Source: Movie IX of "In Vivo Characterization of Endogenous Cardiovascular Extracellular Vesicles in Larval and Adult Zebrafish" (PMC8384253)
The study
The authors use transgenic zebrafish whose cell membranes carry a tethered fluorophore, so that extracellular vesicles (EVs) released by a chosen cell type may also be labelled, and look for them in living animals and in tissue extracts, with and without injury.

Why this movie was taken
It is part of the tissue-challenge experiments. Live, anaesthetised Tg(kdrl:mCherry-CAAX) larvae express membrane-tethered mCherry in endothelial cells, shown here in greyscale. The peripheral circulation is filmed; which vessel is not stated for this movie. Top panel: control larva kept in normoxia. Bottom panel: larva kept in 5% oxygen for 18 h from 3 days post-fertilization. Blood cells are not labelled by a separate marker. The printed clock runs from 0.00 to 10.44 s, about 0.04 s per distinct frame; most frames are duplicated in the file. Scale bar 5 µm.

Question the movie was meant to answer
Does low oxygen affect endothelial-derived labelled particles in the peripheral circulation, and if so how?

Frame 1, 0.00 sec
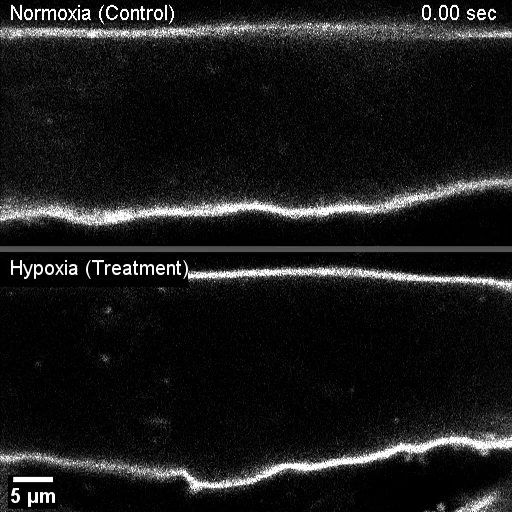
Each panel shows one vessel cut lengthwise, a lumen roughly 20–25 µm across between two sheets of endothelium. mCherry-CAAX is anchored by its lipid tail to the inner face of the endothelial plasma membrane, so the thin, flattened cells appear as two continuous bright walls. Any vesicle that buds from that membrane should carry the tag with it. Blood is unlabelled: plasma and red cells, which normally fill such a lumen and are driven through it by the heartbeat, are dark here, leaving labelled membrane visible against them.

The experiment asks whether 18 h at 5% oxygen changes the load of endothelial particles in the blood. In cultured endothelium, hypoxia can increase vesicle release, but slower clearance or altered flow could also raise the number seen.

At this instant both endothelia look intact. The control lumen holds only a few faint specks over diffuse haze, while the hypoxic lumen carries several distinct particles, mostly grouped in one stretch away from the wall, and some are smeared, probably by movement during the scan. They look about a micrometre or less across, but blur hides true size, so vesicles cannot be separated from larger cell fragments. One frame from one larva per condition cannot establish a difference, nor show flow.

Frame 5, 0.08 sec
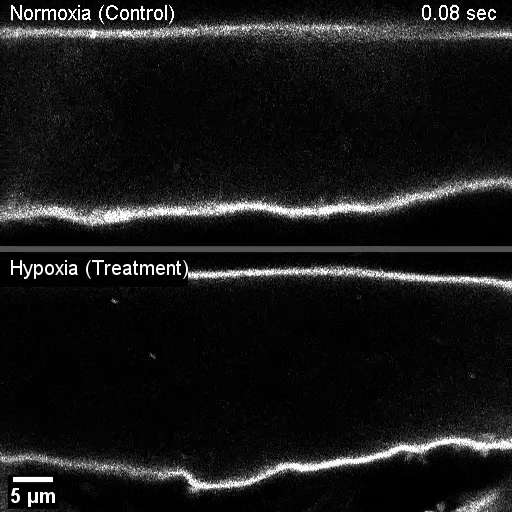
Blood is carrying the labelled particles through the hypoxic vessel, so the number in the lumen changes within hundredths of a second while the endothelial walls stay put. The group seen at the start reappears progressively farther along the lumen, joined by one bright, streaked particle and a loose ring of fragments about 6 µm across, and by 0.08 s only about three small particles remain. If I have matched them correctly, they travel in one direction at roughly 0.5–1 mm/s, faster in mid-lumen than near the wall, as expected for blood slowed by drag at the endothelium. The ring could be membrane pieces on an unlabelled blood cell, or a chance cluster.

No particle visibly buds from the wall here, so these were probably shed upstream. The control lumen still shows only faint specks, too dim to follow reliably. Because particles arrive unevenly, any effect of hypoxia must be judged over many frames, allowing for flow rate.

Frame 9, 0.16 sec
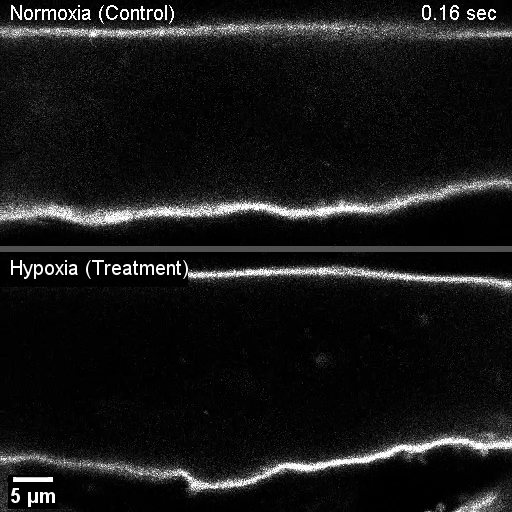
Blood flow keeps sweeping labelled membrane through the hypoxic vessel, and new particles arrive as others leave. One small particle near the upper wall can be matched across three frames: it covers roughly 15 µm, then 12 µm, at about 0.6–0.75 mm/s, which supports the earlier estimate. A later one nearer the lower wall moves at about 0.5 mm/s, in the same direction. The slight slowing could reflect the heartbeat, but the interval is only part of a typical larval cardiac cycle, so one track cannot show it.

By 0.16 s the lumen carries two soft patches 1–2 µm wide plus a smaller speck. The patches are probably vesicles or fragments drifting out of the focal plane, or loose clusters. No particle slows to a stop at the wall or buds from it.

The control endothelium is also unchanged, and its lumen shows only faint, untrackable specks. Haze there, probably from wall cut obliquely, could hide dim particles and exaggerate the difference between larvae.

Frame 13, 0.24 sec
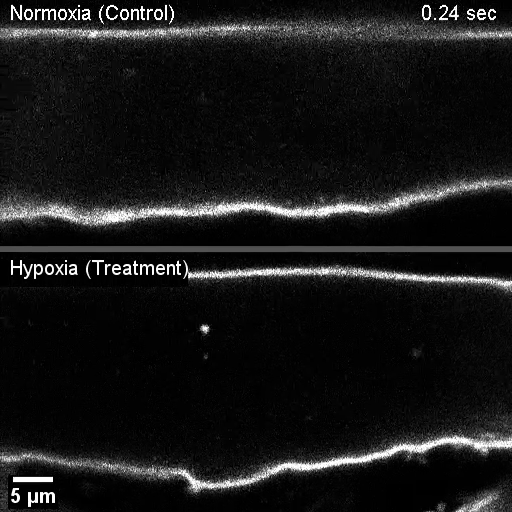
Blood in the hypoxic vessel is slowing, probably as the pressure wave from one heartbeat fades. A bright particle about 1 µm across enters upstream just after 0.16 s and advances roughly 7, 6, then 5 µm per 0.02 s, about 0.35 falling to 0.24 mm/s. A mid-lumen patch covers about 12 µm in the first step, whereas a similar one behind it later makes 6–7 µm steps. The slowing suspected earlier now has several tracks behind it, though a full pulse has yet to be seen.

A fainter particle lying deeper in the lumen starts about 2.5 µm behind the bright one and draws level by 0.24 s. That is shear: wall drag makes blood faster toward the centre. The pair is therefore being carried separately, not joined.

Slower flow keeps each particle in view for more frames, so raw counts would rise without extra shedding. Both endothelia stay unchanged. The control lumen shows only dim patches; one, at 0.20 s, is a very faint oval of blood-cell size, perhaps a red cell.

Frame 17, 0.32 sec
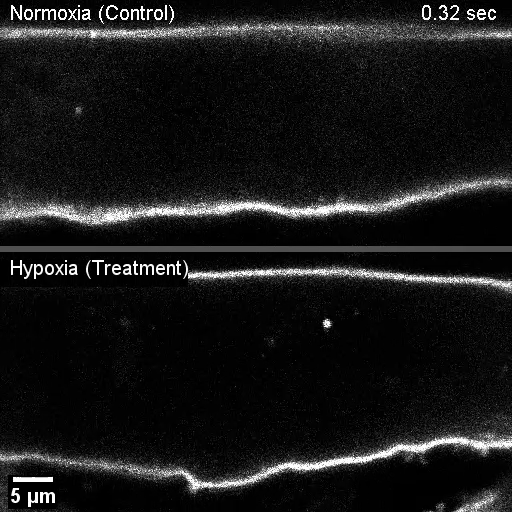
Blood in the hypoxic vessel keeps slowing between beats. The bright particle advances about 4 µm in each of three 0.02 s steps, then 3 µm, about 0.20 falling to 0.15 mm/s. A dim patch at the same depth takes matching steps, while a speck nearer mid-lumen goes from about 5 to 4.4 µm. Particles across the lumen slow together, pointing to bulk flow and probably diastole. The faint companion edges ahead by 0.26 s before being lost, as shear predicts.

The control vessel also carries labelled material. A dim patch covers roughly 9 then 7.5 µm per 0.02 s step, and from 0.30 s a distinct particle moves about 5 µm per step in the same direction. These hint at slowing there too, but their different depths prevent a firm comparison. Release in normoxia is therefore plausible, leaving hypoxia a question of amount. No particle visibly buds from or sticks to either wall.

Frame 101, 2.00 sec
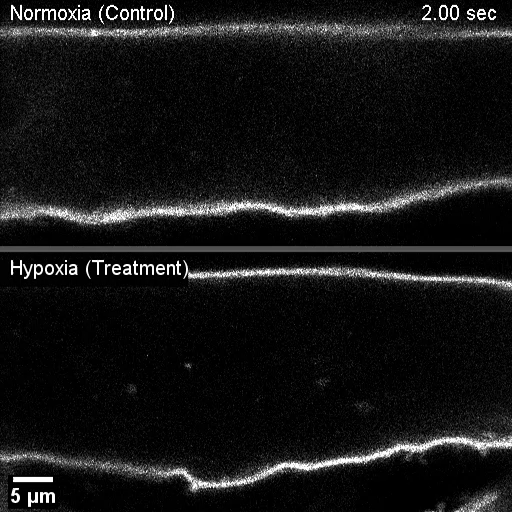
Blood moves in beats, and labelled cells as well as loose particles ride on them. Hypoxic flow surges and fades about every 0.34 s. From 1.88 s one particle advances about 16, 10, then 8 µm per 0.04 s, or 0.4 falling to 0.2 mm/s, repeating the earlier deceleration and strengthening the diastole reading.

Between 0.42 and 0.64 s a hypoxic cell about 8 µm across, packed with bright puncta, skims the lower endothelium, slowing from 0.3 to below 0.2 mm/s; smaller punctate rings pass near 0.78 and 1.50 s. Normoxic blood carries such cells too, with two punctate ones between 0.70 and 0.82 s and an intense, elongated one at about 1 mm/s from 0.96 s. The puncta could be engulfed or bound vesicles, or mCherry inherited by blood cells from haemogenic endothelium.

A small particle beside the lower hypoxic wall slows from 0.15 to about 0.03 mm/s between 0.80 and 1.02 s, then moves on as flow rises again, as expected of wall drag.

At 2.00 s a few dim particles remain in the hypoxic lumen while the control shows almost none. Neither endothelium has changed shape, and no particle has lodged on a wall.

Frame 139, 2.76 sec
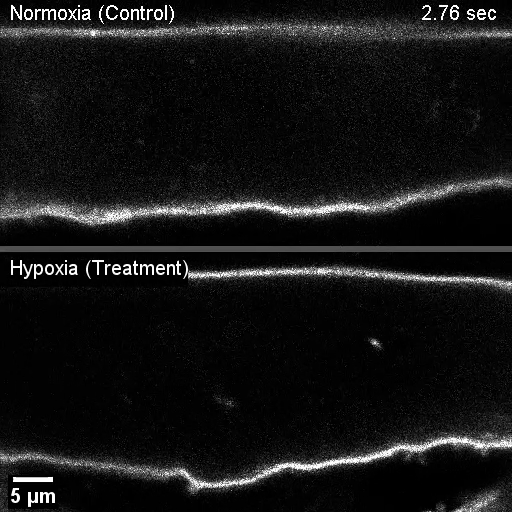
Normoxic blood now carries conspicuous labelled cells. From 2.08 to 2.20 s an oval cell about 8 by 4 µm, with a labelled rim, dark centre and a bright patch at one pole, slows from 0.62 to 0.27 mm/s as a beat fades. Ahead of it, near the lower wall, a bright particle trails a thin labelled thread about 6 µm long: probably membrane drawn out by shear, which would make a compact dot look like a finished vesicle when part of it is still a strand. A punctate cell skims the lower endothelium at 2.30–2.40 s. From 2.64 s a loose ring of specks, roughly 6 by 8 µm, keeps its grouping at 0.45 falling to 0.31 mm/s, favouring particles on an unlabelled blood cell. Normoxic flow thus pulses too, about every 0.27 s, faster than in the hypoxic larva.

In the hypoxic vessel an oval cell about 12 by 5 µm, packed with puncta, crosses from 2.52 s at 0.67 falling to 0.4 mm/s, and has gone by 2.60 s; motion during the scan may skew its shape. It could be a macrophage that engulfed vesicles, a blood cell retaining mCherry from haemogenic endothelium, or a detached endothelial cell.

Counting cell-borne puncta as free vesicles would distort the comparison. Both endothelia remain intact.

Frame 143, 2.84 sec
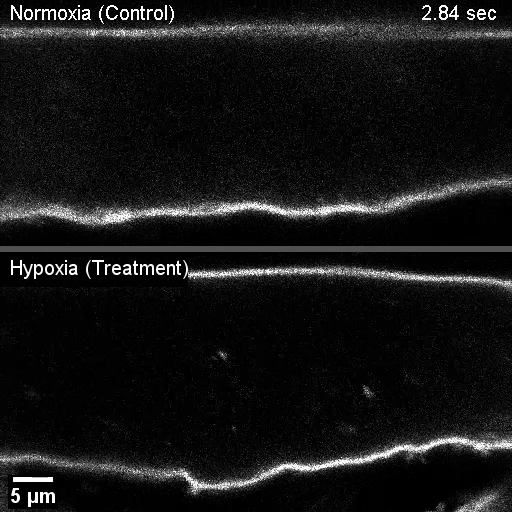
A new heartbeat is probably accelerating blood through the hypoxic vessel: the bright particle must cover at least 17 µm to leave in one step, unless it lost focus. At 2.80 s an intensely labelled cell, roughly 10 by 5 µm, arrives and moves about 28 µm in 0.02 s, or 1.4 mm/s by the printed clock, less if frame timing is uneven. It has left by 2.84 s.

Its smooth outline, dimmer centre and signal stronger than the wall favour a cell expressing mCherry-CAAX itself, perhaps a blood cell from kdrl-positive precursors or a detached endothelial cell, rather than one coated with vesicles. Movement during the scan may explain part of its slant and size.

An oval cluster of specks trails it, again resembling an unlabelled blood cell carrying labelled membrane. At 2.84 s only small particles remain, probably new arrivals. Control specks pass faintly without traceable tracks. One rare cell says little about hypoxia, and both endothelia remain intact.

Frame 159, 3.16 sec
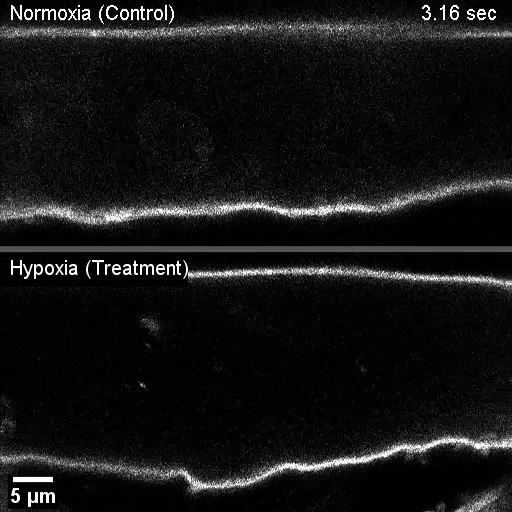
Heartbeat and wall drag together set how labelled cells travel. In the hypoxic vessel an oval cell with a punctate rim and dark centre passes well inside the lumen from 2.86 to 2.92 s, at about 0.8 falling to 0.7 mm/s on the fresh pulse. A second cell, 5–7 µm across, skirts the lower endothelium, covering about 7.5 µm between 2.94 and 3.00 s, about 4 µm by 3.06 s, then 6 µm by 3.10 s and 11 µm by 3.12 s (0.54 mm/s), so it is caught by the next pulse and has gone by 3.14 s. A patch near the opposite wall outpaced it around 3.06 s, so brief wall contact is possible, but it never stops. Its scattered puncta become a ring, as expected if a cell bearing peripheral puncta turns or is sectioned differently.

Normoxic blood carries a bright cell too, about 4.5 by 6.5 µm, with a labelled rim and dense patch. It slows from about 0.8 to 0.4 mm/s between 2.88 and 2.96 s, so strongly labelled cells are not peculiar to hypoxia. A very faint, larger oval follows at 3.14–3.16 s, probably a red cell. Small free particles remain more evident in the hypoxic lumen; both endothelia are unchanged.

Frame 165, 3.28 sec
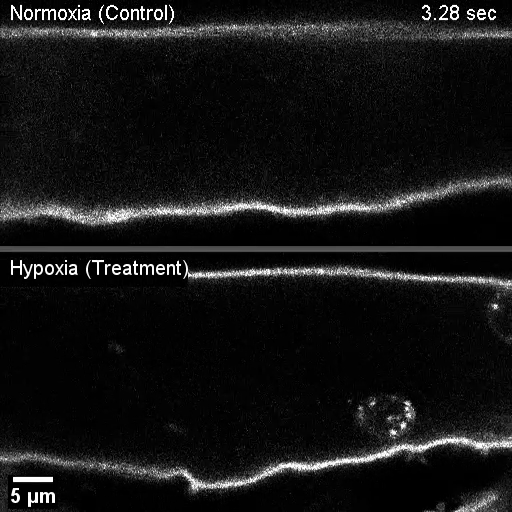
A punctate blood cell is riding a slowing pulse through the hypoxic vessel. Roughly 6–7 µm across, it stays close to the lower endothelium and covers about 10 µm per 0.02 s after 3.18 s, falling smoothly to 5 µm by 3.28 s (about 0.5 to 0.27 mm/s). A second, fainter-rimmed cell near the opposite wall makes similar 6–7 µm steps at the end, so bulk flow is probably fading rather than the first cell gripping the wall.

Its submicrometre puncta lie across the cell, then mostly toward its rim, as if shear turns it. A faint body surrounds them. They could be endothelial vesicles bound to the surface or engulfed, for example by a macrophage. Equally, a blood cell from kdrl-positive precursors could hold inherited mCherry in endolysosomes, where the protein resists degradation.

Such cells therefore cannot be counted as shed vesicles. The control shows only faint specks, and both endothelia are unchanged.

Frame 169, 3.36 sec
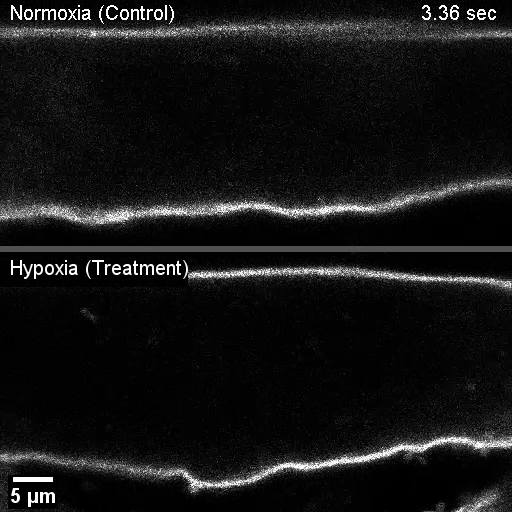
Blood in the hypoxic vessel keeps decelerating, while shear turns the punctate cell as it leaves. A dim particle in mid-lumen shortens its steps from about 7 to 6 µm per 0.02 s, and another nearer the lower wall slows from 6 to 5 µm. The cell instead holds about 5 µm per step (0.25 mm/s), perhaps because it is entering a narrower stretch where blood must speed up, partly offsetting the fading pulse. That steady motion gives no sign of endothelial capture.

Its lowest bright punctum shifts from the leading side toward the middle of the cell's underside, as expected if wall drag rolls the cell. The puncta now mostly ring a dark centre, probably the nucleus or unlabelled cytoplasm, but a single optical section cannot separate bound from engulfed vesicles.

By 3.36 s both cells have gone and only a few dim particles remain, showing how unevenly labelled material arrives. Control specks still cannot be tracked confidently, and both endothelia are unchanged.

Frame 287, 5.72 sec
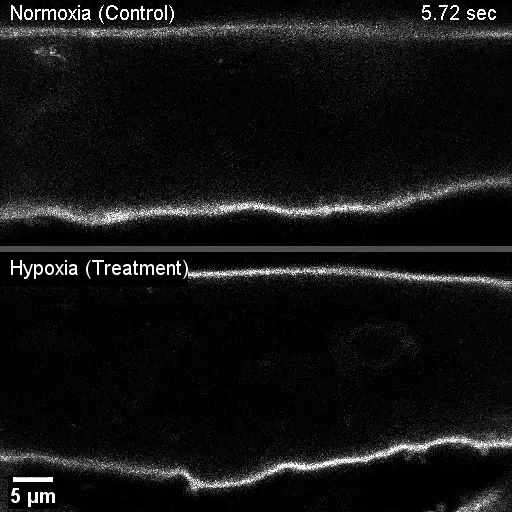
Successive heartbeats, about seven in this interval, keep bringing labelled cells and particles through the hypoxic vessel. A cell with a punctate rim crosses at 4.22 s and another at 5.22 s, and a compact particle brighter than its neighbours skims the lower wall from 5.26 to 5.34 s. On the pulse near 5.52 s two more cells rush past; the one near the upper wall advances about 34 µm from 5.52 to 5.56 s (0.86 mm/s), and both have gone by 5.60 s. Flow then fades, as a faint cell covers about 16, then 12.5 µm per 0.04 s.

The fast cells pair a dim rim with intense internal lumps, favouring engulfed vesicles or inherited mCherry in endolysosomes over surface coating alone. The faint cell, an oval about 11 by 6 µm with a dark oval centre, resembles a nucleated red cell, with weak autofluorescence or residual mCherry outside its nucleus.

Normoxic blood carries punctate cells at 3.60–3.62 s and again at 4.30–4.42 s, the latter beside an intense elongated particle. A small particle creeps along its lower wall at 0.05–0.1 mm/s until a pulse carries it off at 5.24 s, so near-wall slowing is not special to hypoxia. Both endothelia are intact; labelled cells confound counts in either condition.

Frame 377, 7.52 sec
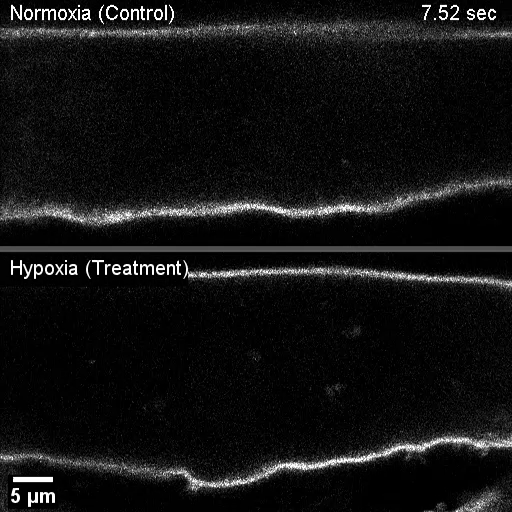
A fresh pulse can be read from one labelled cell in the hypoxic vessel. It drifts in beside the upper wall from 7.14 s, moving about 3 µm in 0.02 s by 7.20 s, then about 10, 18 and 26 µm, so systole lifts it from 0.16 to roughly 1.3 mm/s within 0.06 s. A second punctate cell follows and advances about 31 µm from 7.24 to 7.28 s (0.8 mm/s), showing a labelled rim and bright lumps along one side. Another rimmed cell had passed at 7.02–7.06 s. Repeated passage makes circulating kdrl-derived cells, or cells that have taken up vesicles, more likely than chance detached endothelium.

Large bright bodies travel without cells too: one about 2 µm across runs beside the lower wall at about 0.6 mm/s from 6.54 s. As flow slows after 7.36 s, a particle brighter than the wall moves about 12, 10, then 9 µm per 0.04 s, and by 7.52 s its likely match is only a soft patch. Such dimming suggests drift out of focus, so brightness cannot grade vesicle size.

Normoxic blood carries fewer loose specks but similar cells: a large faint oval at 6.22–6.30 s, probably a red cell, and punctate cells at 6.42, 6.50 and 6.58–6.66 s. Both endothelia remain intact, with no visible budding.

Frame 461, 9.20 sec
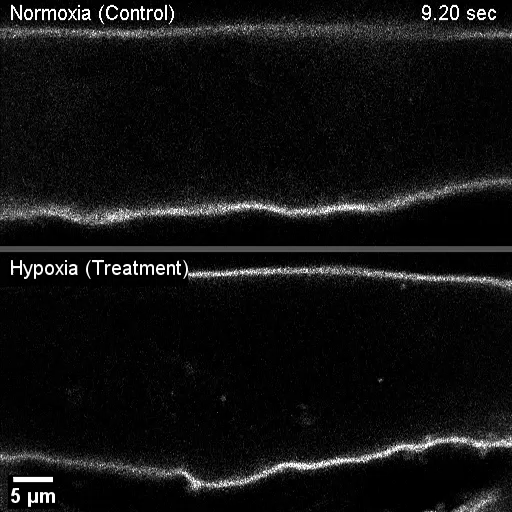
A particle is travelling along the lower hypoxic endothelium, and its pace follows the heartbeat. About 1 µm across and probably the dim speck already creeping there from 8.68 s, it slows from 0.07 to about 0.02 mm/s by 8.88 s. The next pulse lifts it to 0.19 mm/s by 8.94 s, and it then slows to 0.03 mm/s as that beat fades by 9.20 s. That is too fast for a protrusion moving in the wall. Mid-lumen particles keep about 0.2 mm/s near 9.12 s, some six times faster, close to what wall drag alone predicts for something within about 1 µm of the surface. Rolling contact is possible, but adhesion is not needed. Elsewhere in zebrafish embryos, scavenger endothelium of the caudal vein does capture nanoparticles through Stabilin-2 (PMC9665412); neither arrest nor uptake is shown here.

Earlier beats bring two rimmed cells at 7.90 s, a body about 3 µm across and brighter than the wall at 8.02–8.16 s, slowing from 0.45 to about 0.3 mm/s while it blurs out of focus, and at 8.62–8.70 s a cell loaded with bright lumps.

Normoxic blood carries a punctate cell with one intense lump along its lower wall at 7.58–7.66 s, dimmer clusters near the upper wall, and streaked material at 9.12 s that passes without lingering.

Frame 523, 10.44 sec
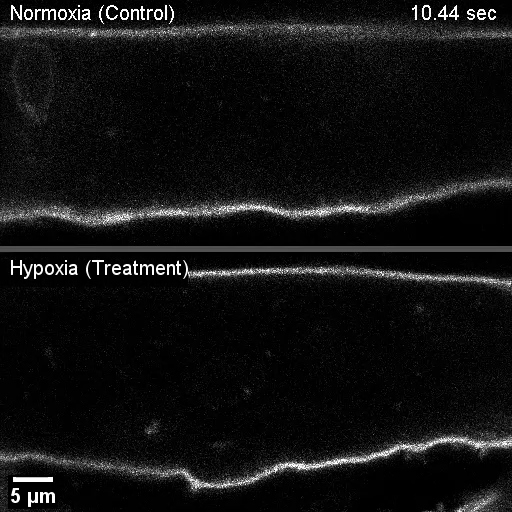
Successive heartbeats are sending labelled cells through both vessels, and hypoxic free particles outlast their passage. The particle on the lower hypoxic wall is not captured: it speeds up with the next pulse at 9.24 s and moves on at about 0.18 mm/s until lost near the downstream end by 9.30 s. That pulse also brings a punctate cell at 9.28–9.32 s, another at 9.38–9.40 s, and a thin labelled thread about 6 µm long that bends as it travels, probably a strand of membrane drawn out by flow.

Near the upper hypoxic wall a particle makes 5–6 µm steps per 0.04 s, then 11 µm by 10.28 s, catching the onset of a pulse. A cell about 8 by 5 µm follows at 0.8 mm/s. Its continuous rim and one lump brighter than the wall favour its own mCherry-CAAX plus a loaded endolysosome, though an attached vesicle cluster would look similar.

Normoxic blood carries a punctate cell at about 0.8, then 0.6 mm/s from 10.12 s, and two more at 10.38–10.42 s. At 10.44 s a faint oval outline, perhaps a red cell, remains. Labelled cells therefore seem as available without hypoxia.

Small loose particles are still more numerous in hypoxia, consistent with greater release or slower clearance, but one larva each prevents a firm conclusion. Both endothelia stay intact.

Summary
Endothelial cells line both vessels with mCherry-CAAX-labelled membrane, while pulsing blood carries labelled material between the walls. Particles about 1 µm or less across are passive passengers, fastest toward mid-lumen and slowed by drag near the endothelium. Flow runs in one direction in both vessels and surges with every heartbeat: about every 0.27 s in the normoxic larva (roughly 220 beats per minute) and every 0.34 s in the hypoxic one (roughly 175). The lower walls pulse at the same rates, by less than 0.1 µm. Typical tracked speed is about 0.36 mm/s in normoxia and 0.24 mm/s in hypoxia, rising briefly to 1 mm/s or more.

Whole cells also carry the label, often in both vessels: more than fifteen labelled cells or cell-sized clusters cross each. Clear hypoxic examples pass at 0.58, 2.52, 2.80, 3.28, 5.54, 7.26 and 8.64 s; normoxic ones at 0.76, 0.98, 2.10, 2.88–2.96, 6.60 and 10.14 s. From 8.68 s one hypoxic particle rode along the lower wall, slowing and speeding up with the beat, and was carried off after 9.24 s.

Both endothelia stayed intact. No particle visibly budded, so the circulating material was probably released elsewhere or earlier.

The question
This movie answers it partly. Over all frames, in equal lumen areas and at equal detection sensitivity, isolated specks average about 2.5 per frame in the hypoxic vessel and 0.6 in the normoxic one; the brightest specks alone still differ about threefold. The gap is not constant: around 5.72 s hypoxic blood carries few distinct particles. Slower hypoxic blood keeps each particle in view longer, but by typical speeds that explains only about a 1.5-fold excess, leaving crudely two- to threefold more passing per second. This fits hypoxia raising the circulating load, but release itself is not seen. Slower clearance, focal depth, haze, or fragments from labelled cells could contribute. Labelled cells do not show the same excess. One larva per condition cannot establish the effect or prove that particles are EVs. The slower heartbeat may be a hypoxic response, anaesthesia or individual variation: acute severe hypoxia slows the adult zebrafish heart (PMC13370623), but wild-type larvae reared in hypoxia had normal rates at 7 days (PMC3925185).

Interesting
1. Labelled cells circulate in both conditions, with bright rims, puncta or internal lumps. They could be blood cells with inherited mCherry, since haematopoietic cells emerge from haemogenic endothelium (PMC4998007), or cells that bound or engulfed vesicles. I am confident that cells carry signal, not of its source. Crossing to macrophage and red-cell reporters, lineage tracing, and transplanting unlabelled blood cells into labelled hosts would separate these.

2. Particles slow strongly beside the lower wall in both vessels (hypoxic 0.80–1.02 and 8.68–9.24 s, normoxic 5.10–5.24 s), then leave with the next pulse. Their pace, about a sixth of mid-lumen speed in the best case, fits drag alone; weak rolling contact is possible but not required. I am fairly confident none was captured in view. Faster volumetric imaging, inert beads of matching size, and Stabilin-2 mutants, in which scavenger endothelium takes up far fewer nanoparticles (PMC9665412), would test for adhesion.

3. Thin labelled threads about 6 µm long pass in both vessels, one trailing a bright particle in normoxia at 2.08 s and one bending in hypoxia at 9.36–9.40 s. They may be membrane strands pulled from cells by shear, an alternative to vesicle budding; motion during the scan could exaggerate their length. I am moderately sure they are real strands. Imaging upstream beds with volumetric speed would show their origin.

4. Short labelled spurs persist on the outer side of the hypoxic lower endothelium near its downstream end throughout. They may be abluminal protrusions, folds or a neighbouring cell; any link to hypoxia is unknown, and imaging the same vessel before and after hypoxia would help.

